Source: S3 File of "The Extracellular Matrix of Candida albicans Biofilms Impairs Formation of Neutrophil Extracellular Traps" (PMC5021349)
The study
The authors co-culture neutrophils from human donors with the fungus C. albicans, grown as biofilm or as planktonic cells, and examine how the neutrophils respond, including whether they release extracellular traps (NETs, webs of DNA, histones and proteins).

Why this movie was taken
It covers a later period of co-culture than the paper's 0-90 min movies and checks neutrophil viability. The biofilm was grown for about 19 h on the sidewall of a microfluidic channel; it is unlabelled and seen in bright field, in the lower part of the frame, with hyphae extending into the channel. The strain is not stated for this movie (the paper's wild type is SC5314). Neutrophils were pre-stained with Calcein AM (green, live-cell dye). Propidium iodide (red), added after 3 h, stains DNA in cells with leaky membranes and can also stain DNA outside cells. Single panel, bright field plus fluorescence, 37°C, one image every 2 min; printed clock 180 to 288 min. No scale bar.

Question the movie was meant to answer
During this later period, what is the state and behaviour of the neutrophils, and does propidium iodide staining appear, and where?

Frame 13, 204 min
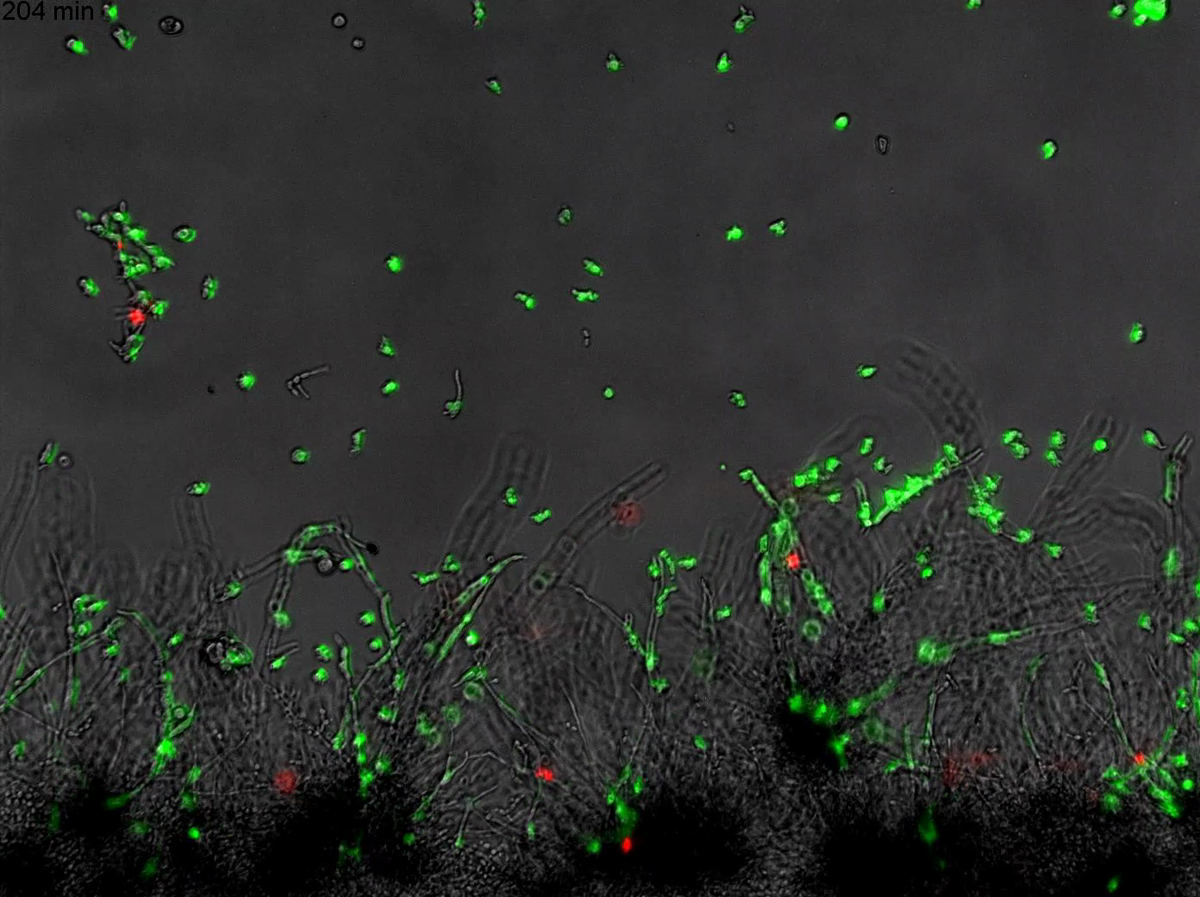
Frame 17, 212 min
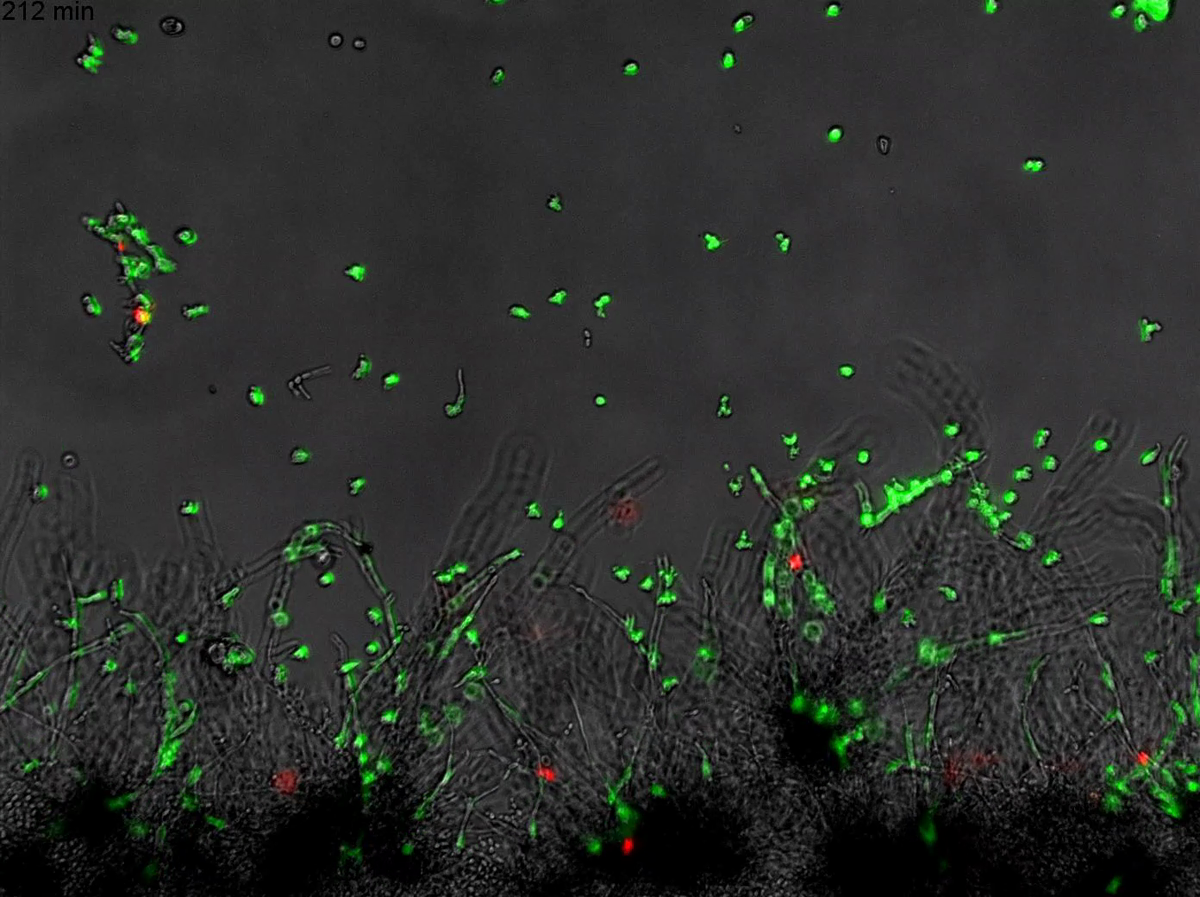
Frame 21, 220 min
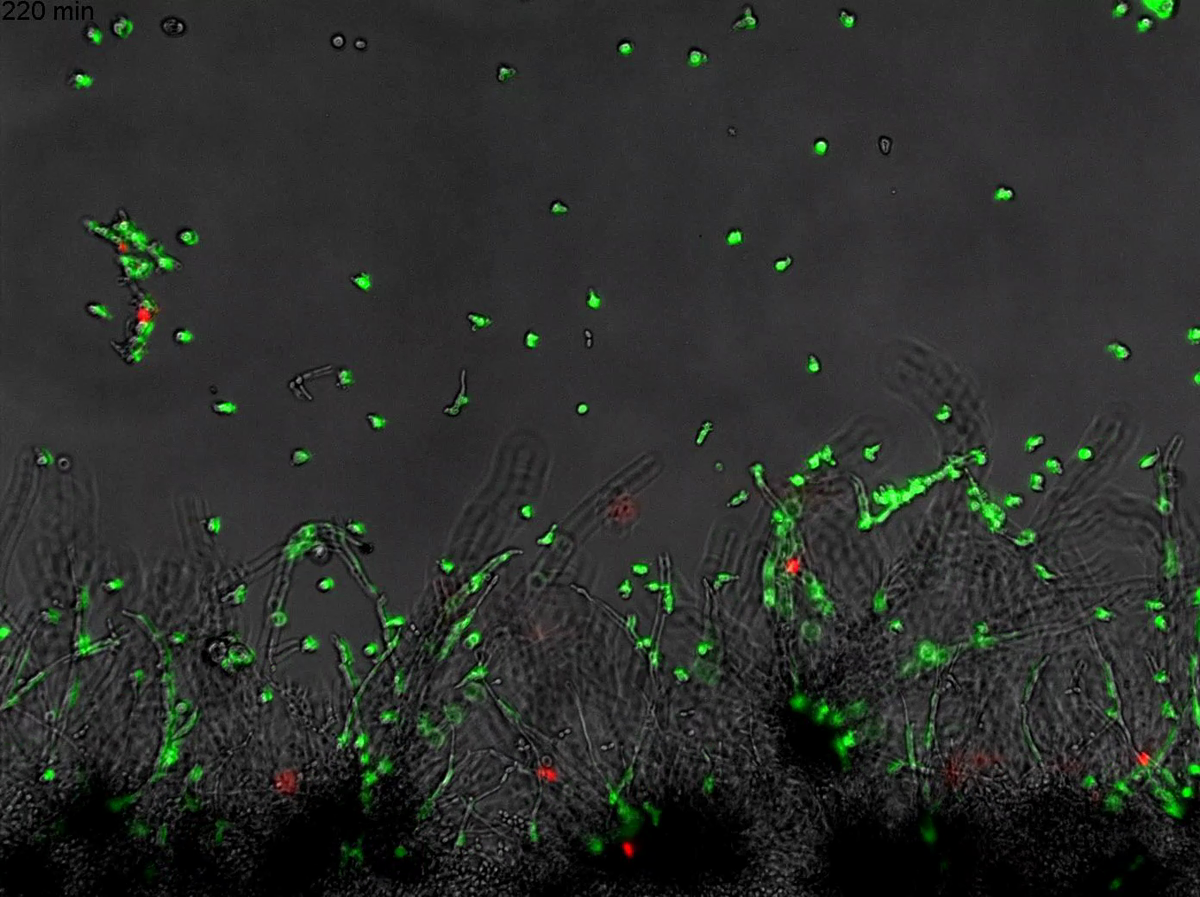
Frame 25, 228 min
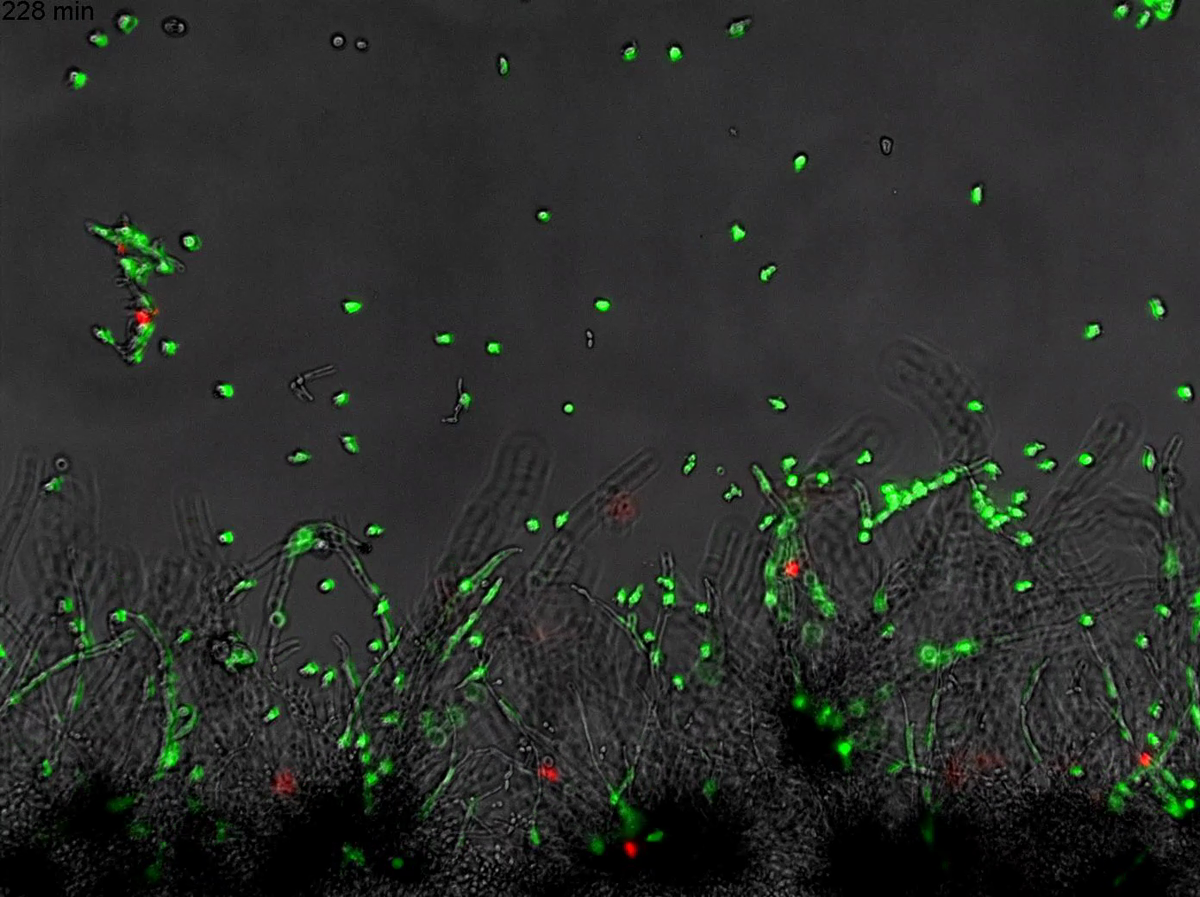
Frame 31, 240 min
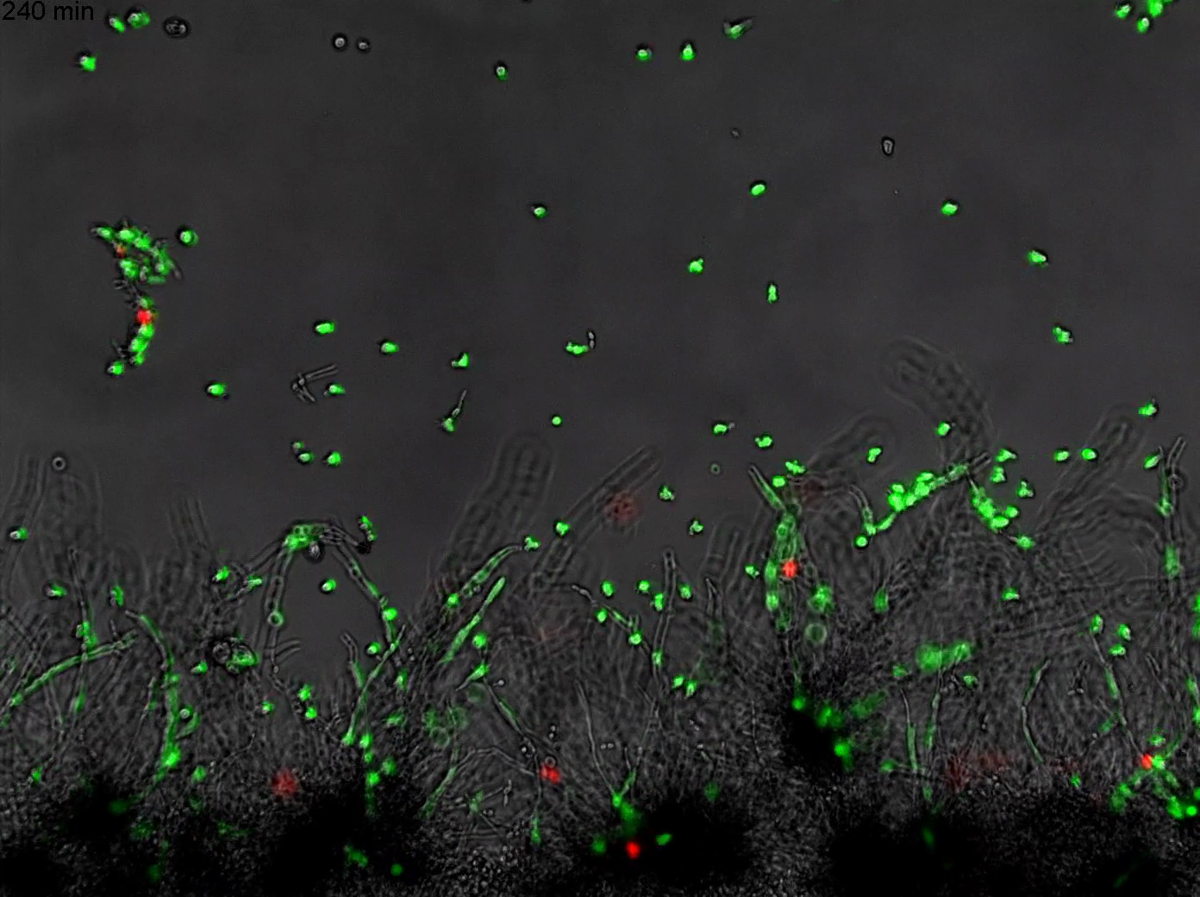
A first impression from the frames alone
A doomed neutrophil stops in a fixed spindle shape roughly an hour before its membrane fails. Seen: a lens-shaped, Calcein-bright cell creeps slowly toward the hyphal tip. From about 216 min it stays in nearly the same place with the same outline, while neighbours change shape and move. Its Calcein fades from about 240-250 min, PI is first faint at about 272 min and strong by 278, and a thin PI-positive remnant unfolds without a widening web. Inference: motility and shape remodelling fail first, then esterase activity or dye retention, then membrane integrity. That order would make arrest an early marker of death. A stalled, slow form of lytic death, necrosis or late apoptosis could each fit. One cell cannot establish a rule.

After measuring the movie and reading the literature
One dying neutrophil stalls, dims, then leaks
One human immune cell beside a fungal filament stopped travelling about an hour before it died and slowly lost its live-cell dye before its membrane gave way, but other cells that stopped or dimmed did not become stained as dead, so neither change is shown to foretell death.

The movie shows human neutrophils on a Candida albicans biofilm from 180 to 288 min. The first reader saw one lens-shaped neutrophil stop, dim and take up propidium iodide, and proposed arrest as an early marker of death. The cause cannot be tested here, because no nuclear, caspase, annexin, actin or histone marker was used, and the two other movies have no PI.

The sequence is real in one cell. It can be followed in every frame. It travelled 62 px over f1-18, then only 4.5 px over f19-34 and 1.9 px over f35-47 after drift correction. Calcein was roughly steady to about 248 min and half lost by 260 min; PI began at 272 min and then rose strongly. Two peers followed through the same frames kept their Calcein, so bleaching is not the cause.

Three details need care. The tailed spindle was present before the stop. The cell was not frozen: it swung, and turned further after PI entry, so some motion may be passive. 'No widening' is only partly shown: no strands are visible to f53, but the thresholded coloured area grew from 77 to 195 px, ending near live-cell size.

The interpretation is weak. Nine of nine arrested peers measured for PI stayed negative, and 58 other tracks of 125 were arrested for at least 32 min, although many lie in crowded biofilm. In fairness to the reader, equal stillness was uncommon in the open channel, 3 of 24 tracks, and general slowing came later. Dimming is not specific either: 8 of 41 other arrested tracks lost about half or more of their green with no listed PI site there. Of the other PI sites examined, one out-of-focus and one edge site are weakly compatible with dimming first, and one shows green falling as red rises.

The simplest account, inferred, is a slow lytic death in a cell that had already settled. A compact NET-like death is not excluded.

The paper reports very few PI-positive cells, no extracellular PI, and inactive neutrophils by 4 h. Fig 2, which covers this experiment, and Fig 1 show no single-cell death course. The nearest opened paper reports actin disassembly preceding the other steps of NETosis, including with C. albicans. What remains new is one Calcein and PI time course. Many cells aligned to PI entry, with death-mode reporters, would decide whether the order is general.

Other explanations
1. Arrest is an early step of this death (0.12). For: precedes Calcein loss by about 32 min; equal stillness is uncommon in the open channel, 3 of 24; some arrested peers (tr0, tr35) kept remodelling. Against: n=1; spindle predates the stop; 9 of 9 measured arrested peers PI-negative.
2. Compact or abortive NET-like death (0.13). For: Candida can trigger NETs, actin disassembly comes early; the coloured mask grew 77 to 195 px before the focus change. Against: final size is near that of the live cell and no strands were seen. Not excluded.
3. Anchoring or injury by a hypha or an ingested filament (0.08). For: persistent tail, double-edged after lysis. Against: tail thinner than nearby hyphae; membrane ghost looks alike. Turning continued after PI, so swinging may be passive.
4. Cell swap, drift, bleaching, focus (0.02). Against: continuous track, measured drift, bright peers.

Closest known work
Nearest: PMC7502743 (opened). Single-cell live imaging of neutrophils with ionomycin, LPS or C. albicans; actin disassembly precedes the other NETosis events. Same: an early cytoskeletal step in an ordered death, including with Candida. Differs: actin probes, thousands of cells, NETosis. Left as new: only one Calcein/PI time course in a biofilm, with halted travel first.
PMC5423591 (passages): PI/Hoechst live imaging; DNA stays inside in necrosis and apoptosis, leaks in NETosis. No motility or Calcein timing in the passages.
PMC6294780 (abstract and one passage): macrophage pyroptosis events aligned to Sytox entry; no movement or Calcein-order passage found.
PMC12256248 (passages): swarms on C. albicans hyphae, slow low SYTOX; population signal.
PMC10626426 (passages): candidalysin and compact NET-like structures; mechanism not tested here.
PMC10777075 (passages): Arp2/3 inhibition kills crowding neutrophils; different trigger.
PMC7747767 and PMC4704541: opened by keyword, no match. PMC7132277: not available.

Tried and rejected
Cell swap: rejected. Drift: rejected. Bleaching: rejected (tr0, tr10). First red-onset map used red minus blue and caught green cells; redone in a check. Late red halo as a NET: not accepted, coincides with the image change at f54, though the mask had begun to grow earlier. Arrest as a specific marker: rejected, 9 of 9 measured peers PI-negative. Dimming as a specific marker: not supported, 8 of 41 other arrested tracks dimmed by about half or more away from listed red sites. General slowing as the explanation: weak; open-channel median step was 6.6, 7.5, 5.8, 4.8 px in successive windows, so real slowing came late, after the target stopped. Recovery of an arrested spindle: not established (tr58, tr194 in crowded hyphae, possible linking errors). tr35 and tr414 green sums are inflated by a touching neighbour near f33-37. Body shrinkage: masks disagree, not claimed. tr10 moved up to 21 px after its arrest window. Searches in checks found no report of neutrophil arrest, then Calcein loss, then PI; titles and abstracts only.

